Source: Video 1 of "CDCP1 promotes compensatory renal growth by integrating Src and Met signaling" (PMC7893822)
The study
The authors use cysts of MDCK cells (canine kidney epithelial line) grown in three-dimensional collagen gel as a model of renal tubules, and knockout mice, to test what the membrane protein CDCP1, a scaffold for the kinase Src, does in signalling by hepatocyte growth factor (HGF).

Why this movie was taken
The cells carry a doxycycline-inducible CDCP1-EGFP gene. They were first cultured in collagen to form cysts, then doxycycline (1 μg/ml) was added to switch on the transgene, without HGF stimulation. The movie follows a cyst live on a confocal microscope. Four panels: top left, CDCP1-EGFP (green); top right, mCherry-CAAX (magenta), mCherry fused to the C-terminal region of KRAS, a membrane-targeting sequence; bottom left, DIC (transmitted light); bottom right, merge. Images every 30 min for about 40 h; the printed clock runs from 0 d 0 h to 1 d 15.5 h. The file has more frames than time points, so some may be repeats or blends. No scale bar is given.

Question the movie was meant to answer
Does switching on CDCP1-EGFP in an already formed cyst alter its shape or its cells, and if so, when and where?

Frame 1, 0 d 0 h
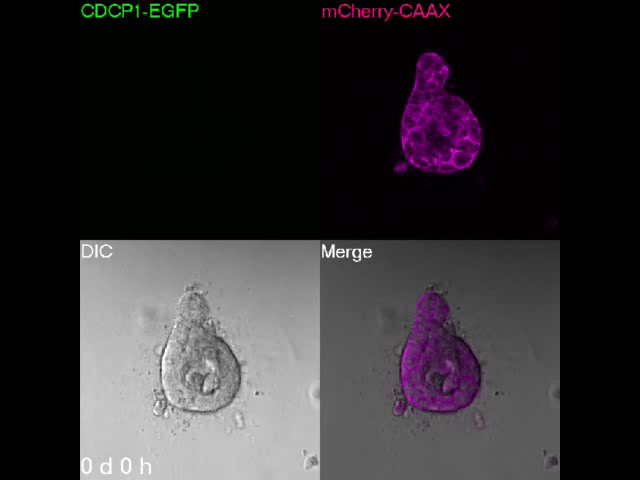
The MDCK cells have built a closed epithelial cyst, a simple stand-in for a renal tubule. In such cysts, the basal surfaces face the collagen, lateral junctions hold neighbours together, and apical surfaces line a fluid-filled lumen. HGF acting through its receptor Met normally loosens this order, so that cells extend into the matrix and form tubules. CDCP1 is a transmembrane scaffold that recruits and activates Src, which can remodel adhesions and the cytoskeleton. Here doxycycline switches CDCP1-EGFP on without added HGF, testing whether the scaffold alone can disturb a finished cyst.

At time zero the transgene is effectively silent, with no detectable CDCP1-EGFP, as expected before transcription, translation and delivery to the membrane. mCherry-CAAX outlines tightly packed cells, and the outer basal border is smooth, with no thin extensions into the gel. An irregular central cavity, probably the lumen, holds refractile material that may be shed cells. The cyst is not a plain sphere: a blunt, cell-filled lobe already projects from one end. Because this lobe precedes visible CDCP1-EGFP, it belongs to the baseline, and only later changes in it or elsewhere could be linked to induction. Small bodies around the cyst are probably debris or dead cells.

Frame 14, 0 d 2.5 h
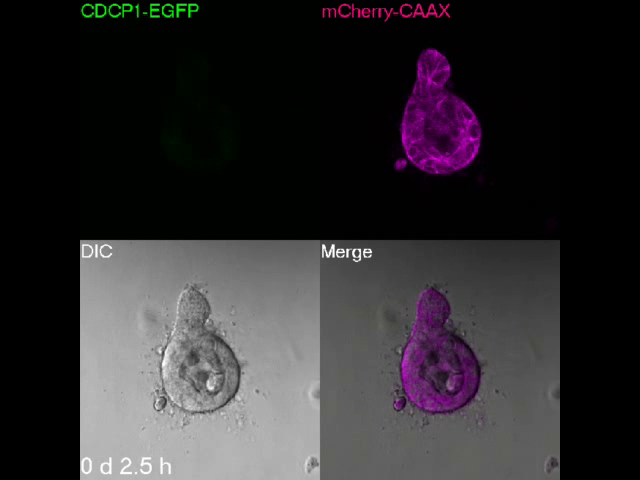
The cells are starting to make CDCP1-EGFP: a very faint signal emerges at about 2 h and by 2.5 h traces both the main cyst wall and the lobe. This delay fits the time needed for doxycycline to activate transcription, then for the protein to be translated and its EGFP to mature. The signal is too weak to show whether the scaffold has reached the plasma membrane.

The epithelium is already moving. In the lobe, mCherry-CAAX boundaries shift from rounded outlines to longer, converging ones, while the lobe's own width and that of its neck hardly change, so neighbours are rearranging inside a stable outline. The central cavity also gains a broader, clearer outline, perhaps through fluid secretion or wall rearrangement, although a small focal shift could contribute. These changes begin within the first hour, before detectable CDCP1-EGFP, so they probably reflect ordinary cyst remodelling. The outer border stays smooth, and no cell extends into the collagen.

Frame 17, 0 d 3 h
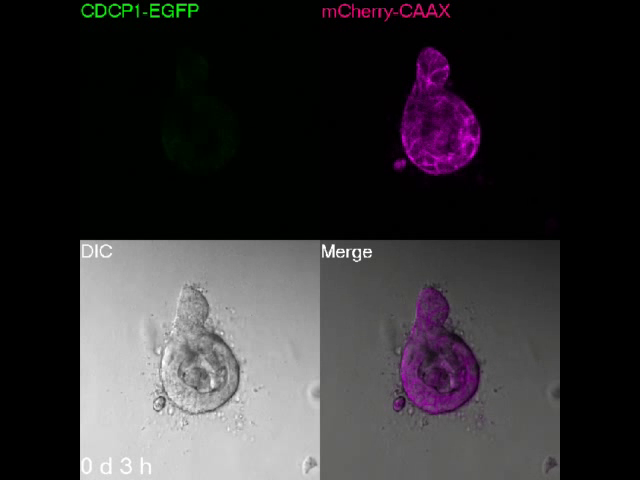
The cyst remains a closed epithelium while its lumen contents shift and its cells continue to make only traces of CDCP1-EGFP. The reporter is still a faint haze over wall and lobe, perhaps slightly clearer in the lobe, with no enrichment at cell borders that would show delivery to the plasma membrane.

The cavity now has a rounder, more continuous edge, and the material inside has rearranged: the refractile body is less distinct and a darker mass lies nearby. Loose, probably shed cells could move this far within half an hour, and fluid pressure could round the lumen. However, objects in the surrounding gel also change sharpness, so a focal shift may explain part of this.

In the lobe, mCherry-CAAX boundaries still converge, with small shifts between neighbours that fit continued junctional remodelling. The basal outline stays smooth, so there is no sign yet of a CDCP1-driven response.

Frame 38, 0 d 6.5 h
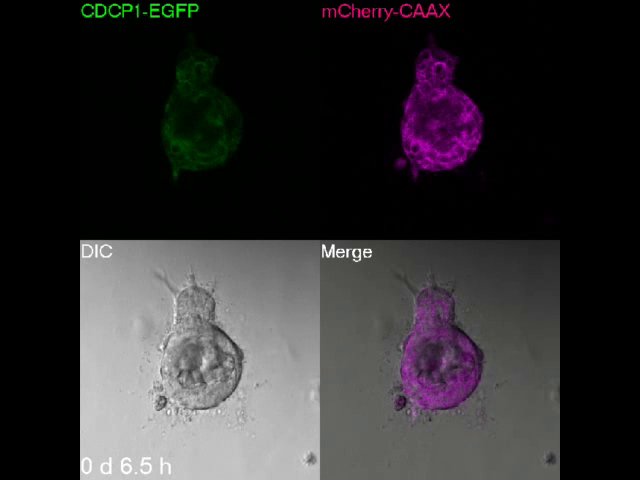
The cells have begun to breach the cyst's smooth basal outline, sending thin extensions into the collagen without added HGF. The first spike emerges from the lobe tip at about 4 to 4.5 h. By 6 h a longer, oblique process leaves one shoulder of the lobe and another grows from the main cyst wall at the opposite end; by 6.5 h a fine one appears on the other shoulder. CDCP1-EGFP and mCherry-CAAX both fill the tip and far-wall extensions, so these are cell protrusions rather than debris.

Over the same hours CDCP1-EGFP brightens and, from about 5 to 6 h, increasingly traces cell borders alongside mCherry-CAAX, which suggests it is reaching the plasma membrane. There it could activate Src, loosening adhesions and driving actin-based protrusion. The timing fits, but this movie has no uninduced control, and the lobe was already remodelling.

The lobe also broadens, and its cell outlines become rounder, while the main cyst remains cohesive.

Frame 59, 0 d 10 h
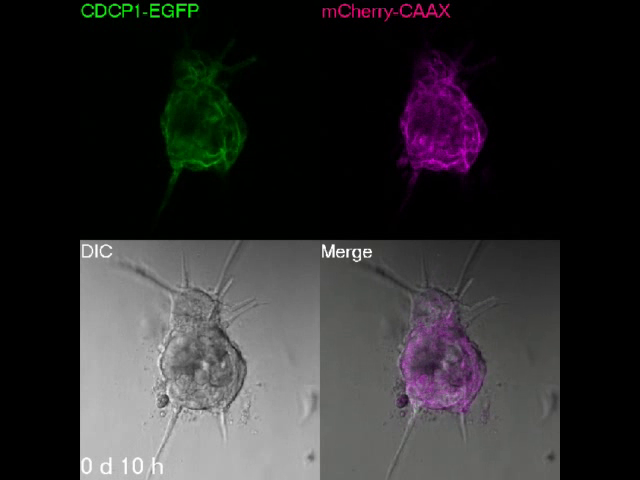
The cyst's cells are now invading the collagen from many points while remaining joined as one epithelium. The shoulder processes and the far-wall process lengthen steadily, and the latter nears the main cyst's diameter in length by 10 h. A second far-wall process emerges at about 8 h. From 8 to 8.5 h, short spikes sprout along one side of the lobe and neck, growing into a fan by 10 h. Fine spikes at the lobe tip reduce to one main process, so some are probably exploratory.

CDCP1-EGFP brightens throughout and enters several extensions, increasingly sharing the linear cell borders marked by mCherry-CAAX. Rounded cell outlines give way to elongated ones, and the far wall flattens between its two processes, as if they were pulling on the collagen. Membrane CDCP1 could be driving this through Src-dependent adhesion turnover and actin remodelling, but neither is measured here. Inside, the lumen boundary becomes harder to follow, perhaps through cell rearrangement or a focal shift.

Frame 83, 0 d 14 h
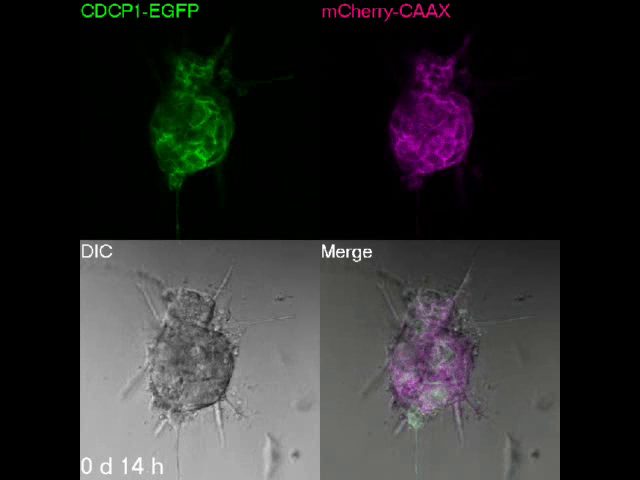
The cyst's cells are remodelling their invasive processes rather than simply lengthening them. The long oblique far-wall process shortens or leaves focus by 12 h. From about 12.5 h a thinner one, rich in CDCP1-EGFP, grows from nearly the same site, and by 14 h it extends far into the gel. A rounded, membrane-outlined bulge has formed at its base, probably a cell body beginning to follow its protrusion out of the wall. The neck's fan of spikes gives way to one long, fine process, and at its base both markers outline a second small body bulging from the neck. Such turnover fits cells that repeatedly attach to collagen, pull and let go, which Src-dependent adhesion turnover could promote.

CDCP1-EGFP keeps brightening and by 14 h traces polygonal cell borders, so much of it probably lies at the plasma membrane. mCherry-CAAX shows these neighbours still touching, so the cells invade without general scattering. The main cyst keeps its size. A focal shift or rotation could explain the newly visible flank process and the loss of a clear lumen.

From about 11.5 h an elongated body also enters the gel near the far-wall corner. It is out of focus and shows no marker yet, so it may be a separate motile cell or part of a process from another plane.

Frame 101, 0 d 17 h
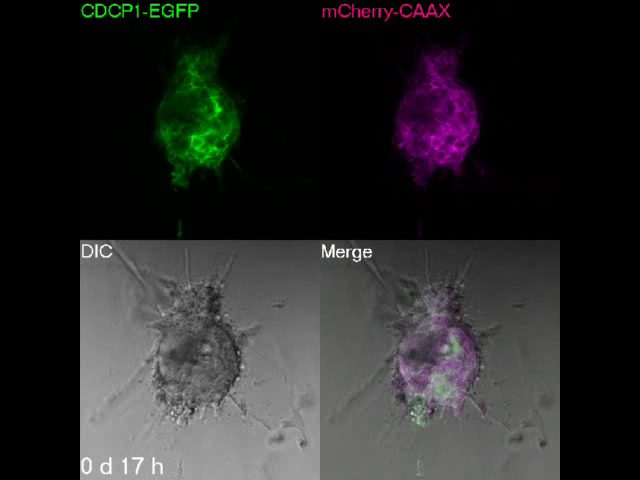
The cyst's cells keep swapping one invasive process for another while staying joined. The fine far-wall process persists to 15.5 h and is gone from view by 16 h. At 17 h only a short distal piece containing CDCP1-EGFP is visible, either a torn-off remnant or a segment re-entering focus. The bulge at its base becomes lumpy but does not advance, so my suggestion that a cell body was following its protrusion out is not borne out so far.

At the far-wall corner, another process lengthens until, by about 15 h, it meets the elongated body lying in the gel. That body then changes shape within half an hour, from a lens to an arch with side arms, while static debris nearby stays equally sharp, so this is probably a moving cell or protrusion rather than a focal shift.

On the neck, the long process gives way to a short fan by 15 h, then fades. One shoulder process and an oblique flank process lengthen, and a new straight spike rises from the lobe tip by 16.5 h.

CDCP1-EGFP now concentrates in a few ring-like cell outlines and one junction-like patch, more unevenly than mCherry-CAAX. This suggests local accumulation or cell-to-cell differences in expression, rather than simply more membrane. Src activity there remains a guess.

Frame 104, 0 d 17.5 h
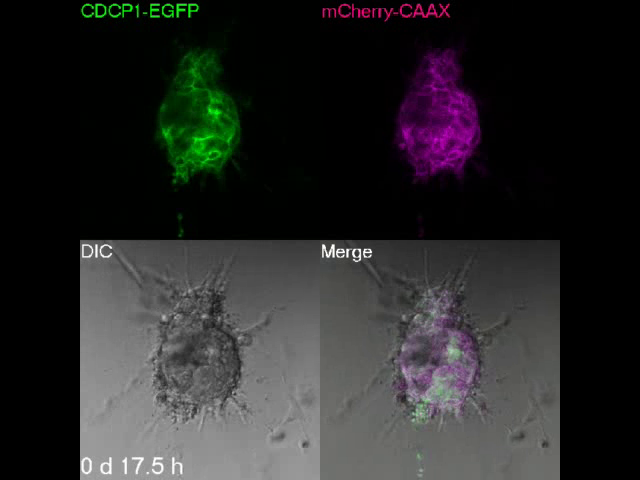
The cyst's cells keep probing the collagen: several short spikes fringe the far wall, more crowd one side of the lobe tip, and a process from the neck extends farther outward. The long process at the far-wall corner is largely lost from view, though the changed DIC texture suggests that a focal shift contributes. The branched, elongated body beyond it still lies in the gel and now gives a faint patch of CDCP1-EGFP and mCherry-CAAX, so it probably belongs to the same cell line.

The distal piece in line with the earlier far-wall process changes within half an hour from a short rod into a string of beads carrying CDCP1-EGFP and faint mCherry-CAAX. Membrane tubes cut off from their cell can bead like this, but a process passing in and out of the imaged plane would look the same, so the frames do not decide between them. The bulge nearer the wall breaks up into small rounded, membrane-outlined bodies, which could be blebs or fragments left by retraction, and still does not advance.

CDCP1-EGFP now picks out a curved border and another ring-like outline, still unevenly among cells that remain joined.

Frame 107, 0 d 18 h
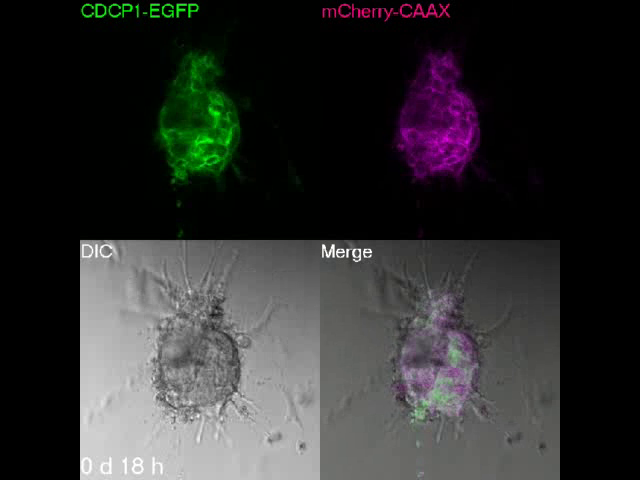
The cyst's cells are extending further at both ends, and a slender marker-carrying body now comes into view in the gel beside the flank. It lies where the branched body was half an hour earlier, carries CDCP1-EGFP and mCherry-CAAX, and a thin CDCP1-EGFP thread appears to run from it to a small ring-outlined body on the cyst's flank. It could be a motile cell touching the cyst or a long process seen partly in plane; its origin cannot be read from these frames.

At the lobe tip, several spikes now splay out as long, slender processes. On the far wall, short spikes lengthen, and at one corner they merge at a broader, wedge-shaped base carrying faint CDCP1-EGFP and mCherry-CAAX. The long corner process is visible again with both markers, so its loss at 17.5 h was probably a matter of focus. A widening base could mean cytoplasm is moving into a protrusion anchored to collagen, but no cell body has moved out there. The neck process blurs and the DIC texture shifts, so focus probably adds to these gains and losses.

The beaded string dims and resolves into two spots. The fragmented bulge becomes more compact against the wall, as if retracting.

CDCP1-EGFP now marks elongated borders along one flank as well as the ring-like outlines, and neighbours still share mCherry-CAAX-marked borders, so invasion continues without scattering.

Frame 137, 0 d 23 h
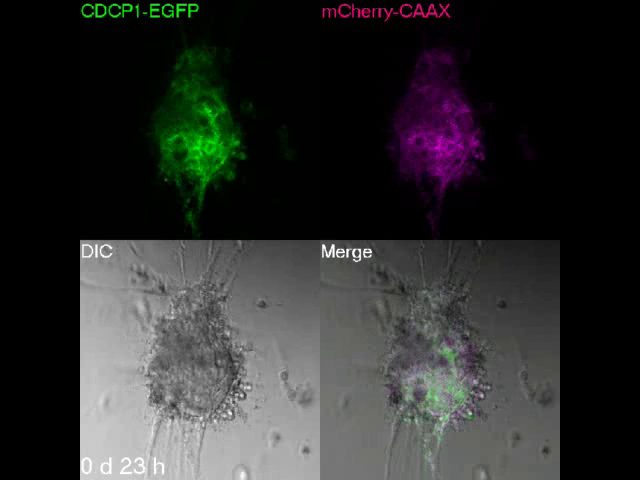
The cyst's cells are building thicker, longer invasive strands, while their smooth basal boundary breaks up into small bulges. By 19.5 h several nearly parallel processes run from the far wall into the collagen, and by 20.5 h a stout strand rich in CDCP1-EGFP and mCherry-CAAX has appeared there. It widens and frays, and by 23 h forms two converging strands with a broad base in the wall. Such strands could bear traction on collagen. The stout strand's tip is continuous with the last of the isolated spots, which stays in view until 20 h, so that spot was more likely the end of a process lying out of plane than a torn-off remnant. The strand's base is well to one side of the earlier fine process's base.

Beside the flank, the slender body in the gel is separate from the wall in view. By 20 h it is a curved spindle nearly as long as the main cyst is wide, then it shortens by about half within an hour into a dumbbell and stays small, still carrying both markers. This looks like a lone cell, or a severed process, retracting and rounding.

From 19.5 h small, rounded, membrane-outlined bodies accumulate along the far wall and one flank. These are probably blebs or retracting protrusions, perhaps from raised contractility, but dying cells are possible.

CDCP1-EGFP now forms a tangled network around dark, rounded spaces, and the neck merges into a tapered outline. Blurring suggests that focus contributes, but the cells remain largely joined.

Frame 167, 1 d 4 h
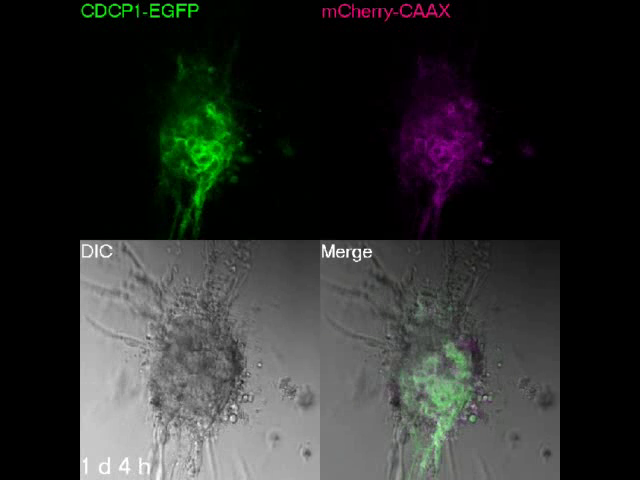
The cyst's cells are consolidating the far-wall outgrowth into a multicellular-looking cord. The two strands that converged at 23 h separate by about 1 d 1.5 h, and over the next hours the stouter one thickens and becomes continuous with a wall that tapers into it. At its base, CDCP1-EGFP and mCherry-CAAX outline a cluster of small rings, probably closely packed cells. Cells may be funnelling toward the strand and pulling together on collagen, as in early tubule formation, but no cell can be followed out and no lumen is visible in the cord.

The lobe behaves differently. From about 1 d 0.5 h, granular bodies collect along processes at one corner, widening into a beaded column, perhaps membrane fragments or blebbing extensions. Long processes spread from the opposite shoulder. On the adjacent flank, a process that appears at about 1 d 1 h has, by 1 d 4 h, a spindle-shaped swelling near its base, perhaps a cell body entering it. The lobe's two membrane signals fade together, which suggests defocus or thinning rather than selective CDCP1 loss.

The dumbbell-shaped body in the gel breaks into a cluster of granules between about 1 d 2.5 h and 1 d 4 h, as a dying cell or a disintegrating process would. Rounded bodies persist along the other flank, but most of the cyst stays joined.

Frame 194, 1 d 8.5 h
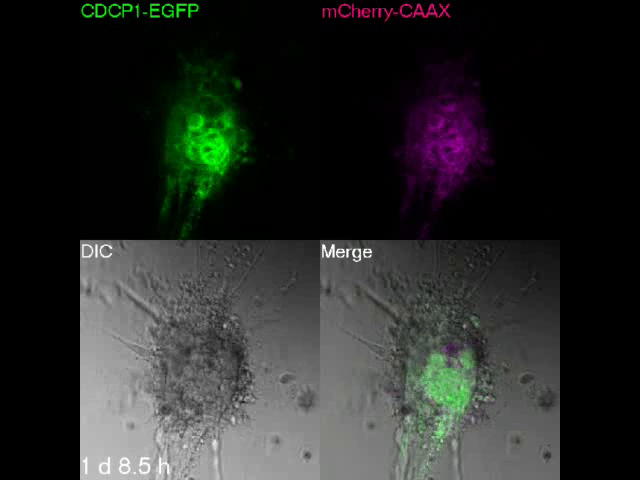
The cyst's cells are pulling back from the far-wall cord and rounding up behind it, so the cord I described as consolidating was not a stable early tubule. By 1 d 5.5 h CDCP1-EGFP is concentrated in a blunt proximal stub, but mCherry-CAAX still traces a thin strand beyond it until about 1 d 7 h, so the two parts had not come apart. By 1 d 8 h the stub is shorter and the distal part is a dim, granular trail. Retraction, or thinning under tension, would explain this, though defocus may contribute to the dimming. Straight processes beside it persist in DIC.

At the base, cells form a compact cluster of rounded outlines. CDCP1-EGFP rises there relative to mCherry-CAAX, but by about the same fraction as in the lobe and the rest of the cyst, so this looks like continued transgene accumulation while mCherry fades, not selective recruitment. Rounding could reflect contractility, division or stress; neither Src activity nor viability is measured.

On one flank, the spindle-shaped swelling remains at the base of its process, where small spots of CDCP1-EGFP and, for a time, mCherry-CAAX mark it. Beside the neck, a compact body bright in both markers appears at about 1 d 4.5 h and dims over the next hours, perhaps a rounded cell or a large bleb. New spikes leave one lobe shoulder by about 1 d 6 h, then fade. Granular bodies spread along the border, but most cells remain joined.

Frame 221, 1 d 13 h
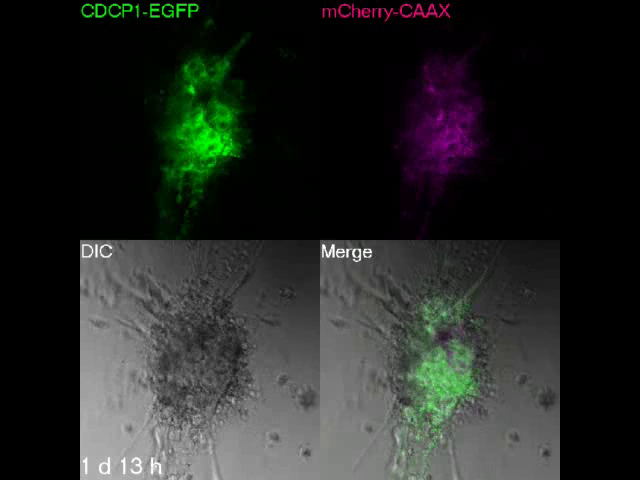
A cell-like body now leaves the cyst. On the flank, the spindle-shaped swelling that sat at the base of a process slides outward from about 1 d 9.5 h, rounds up on its outer part by 1 d 11 h, and by 1 d 12 h lies in the gel with a clear gap behind it, having moved by roughly a third of the main cyst's width. Movement behind a leading process and loss of the trailing link are what a cell migrating out would show. A retracting, severed process could look similar, and the body lies mostly outside the fluorescence plane, so its CDCP1-EGFP level is unknown.

At the far wall, the rounded cluster behind the cord gives way by 1 d 10 h to crowded, irregular outlines, and CDCP1-EGFP again links the wall to a tapered strand. The lobe's CDCP1-EGFP and mCherry-CAAX outlines return in the same half hour, favouring defocus over thinning for their earlier fading, and a change of plane may also explain part of the cluster's loosening. By 1 d 11.5 h the strand's distal part breaks into beaded rows, which dim by 1 d 13 h, while ring-like cell outlines occupy its base. None of these cells clearly moves into the gel.

From 1 d 10.5 h a straight process carrying both markers grows from one lobe shoulder, and a small bright patch persists near the neck, perhaps a junction or clustered membrane. The rest of the cyst stays joined but granular; cell stress cannot be excluded.

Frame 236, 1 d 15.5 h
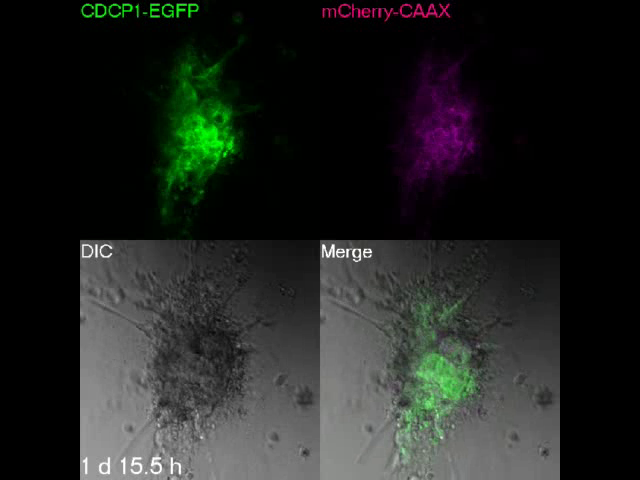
The cyst's cells are still probing the collagen nearly 40 h after induction. From about 1 d 14 h, one process lengthens and straightens from a lobe shoulder, and another carrying CDCP1-EGFP leaves the opposite flank near the neck. The marked process on the other lobe shoulder persists while its base broadens. The lobe's ring-like outlines become streaks converging toward it by 1 d 15 h, perhaps because cells are elongating along the pull, although defocus may contribute. The small patch near the neck, rich in both markers, drifts and elongates but lasts until about 1 d 15 h, so it is a persistent accumulation of membrane, whether or not it is a junction. The body that left the flank moves farther away, to the edge of the field by 1 d 14 h.

At the far wall, beaded membrane dims further and straight processes become granular, so the cord ends fragmented rather than as a tube.

Across the movie, extensions began as CDCP1-EGFP became visible at cell borders and spread from both ends, without general scattering, although at least one cell-like body left the wall. That timing fits CDCP1 driving invasion, probably through Src, but an uninduced cyst would be needed to establish cause.

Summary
MDCK cells form a closed epithelium around a lumen, basal side facing collagen. CDCP1 is known to scaffold Src, which can remodel adhesions and actin. At 0 h this cyst, already lobed, has a smooth basal outline and no detectable CDCP1-EGFP. The reporter becomes faintly detectable at about 2 h. Thin processes leave the lobe tip from 4 to 4.5 h and the opposite wall by 6 h, as CDCP1-EGFP begins to trace cell borders. By 10 h they arise at many sites; by 17.5 h spikes fringe much of the cyst. Individual processes turn over. From about 20 h the far wall builds thicker strands, which form a cord by 1 d 4 h. It retracts, partly recovers, and is fragmented by 1 d 15.5 h. The lumen becomes untraceable and the outline granular, but most cells stay together and no hollow tubule forms. Late on, a cell-like body slides out along a flank process and is separate from the wall by about 1 d 12 h. Another marker-carrying body of unknown origin lies free in the gel from about 18 h and breaks up by 1 d 4 h.

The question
Partly answered. After induction, the finished cyst loses its smooth basal outline and its cells repeatedly extend into collagen without added HGF. The change begins at 4 to 4.5 h at the lobe tip, then involves the opposite wall and flanks. Compare 0 h (smooth, reporter-negative) with 6.5 h (first processes), 17.5 h (widespread spikes), 1 d 4 h (thick strands) and 1 d 12 h (a body detached from one flank). CDCP1-EGFP precedes the extensions by about 2 h, consistent with it driving them. Cause is not established: this is one cyst, with no uninduced, doxycycline-only or EGFP-only control, and cell borders in the lobe were rearranging before CDCP1 appeared. Src activity is not measured, and focal shifts blur later details.

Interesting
First, invasion is mostly collective, yet single bodies may leave. On one flank a spindle-shaped swelling sits at the base of a process from about 1 d 4 h, moves out from 1 d 9.5 h and reaches the edge of the field by 1 d 14 h. The movement is clear; whether it is a whole cell is not, because no nucleus is marked and it lies mostly outside the fluorescence plane. A nuclear reporter and z-stacks would decide.

Second, CDCP1-EGFP is somewhat patchier than mCherry-CAAX, concentrating in a subset of cell outlines at 17.5 h. Both signals become more uneven with time, and CDCP1-EGFP rises relative to fading mCherry throughout the cyst, so evidence for selective accumulation is modest. Variable expression, local clustering or unequal focus could cause it. Clonal lines, mosaic cysts and an active-Src stain could show whether high-CDCP1 cells lead protrusion.

Third, small rounded, membrane-outlined bodies gather at the border from 19.5 h and remain along one flank at 1 d 4 h, while the free body in the gel shortens to a dumbbell by 21 h and breaks into granules by 1 d 4 h. The border bodies could be contractility-driven blebs, retraction fragments or dying cells, and the free body's break-up looks most like death or disintegration. Their presence is clear, their identity uncertain. Caspase and viability reporters, plus myosin inhibition, would separate these.

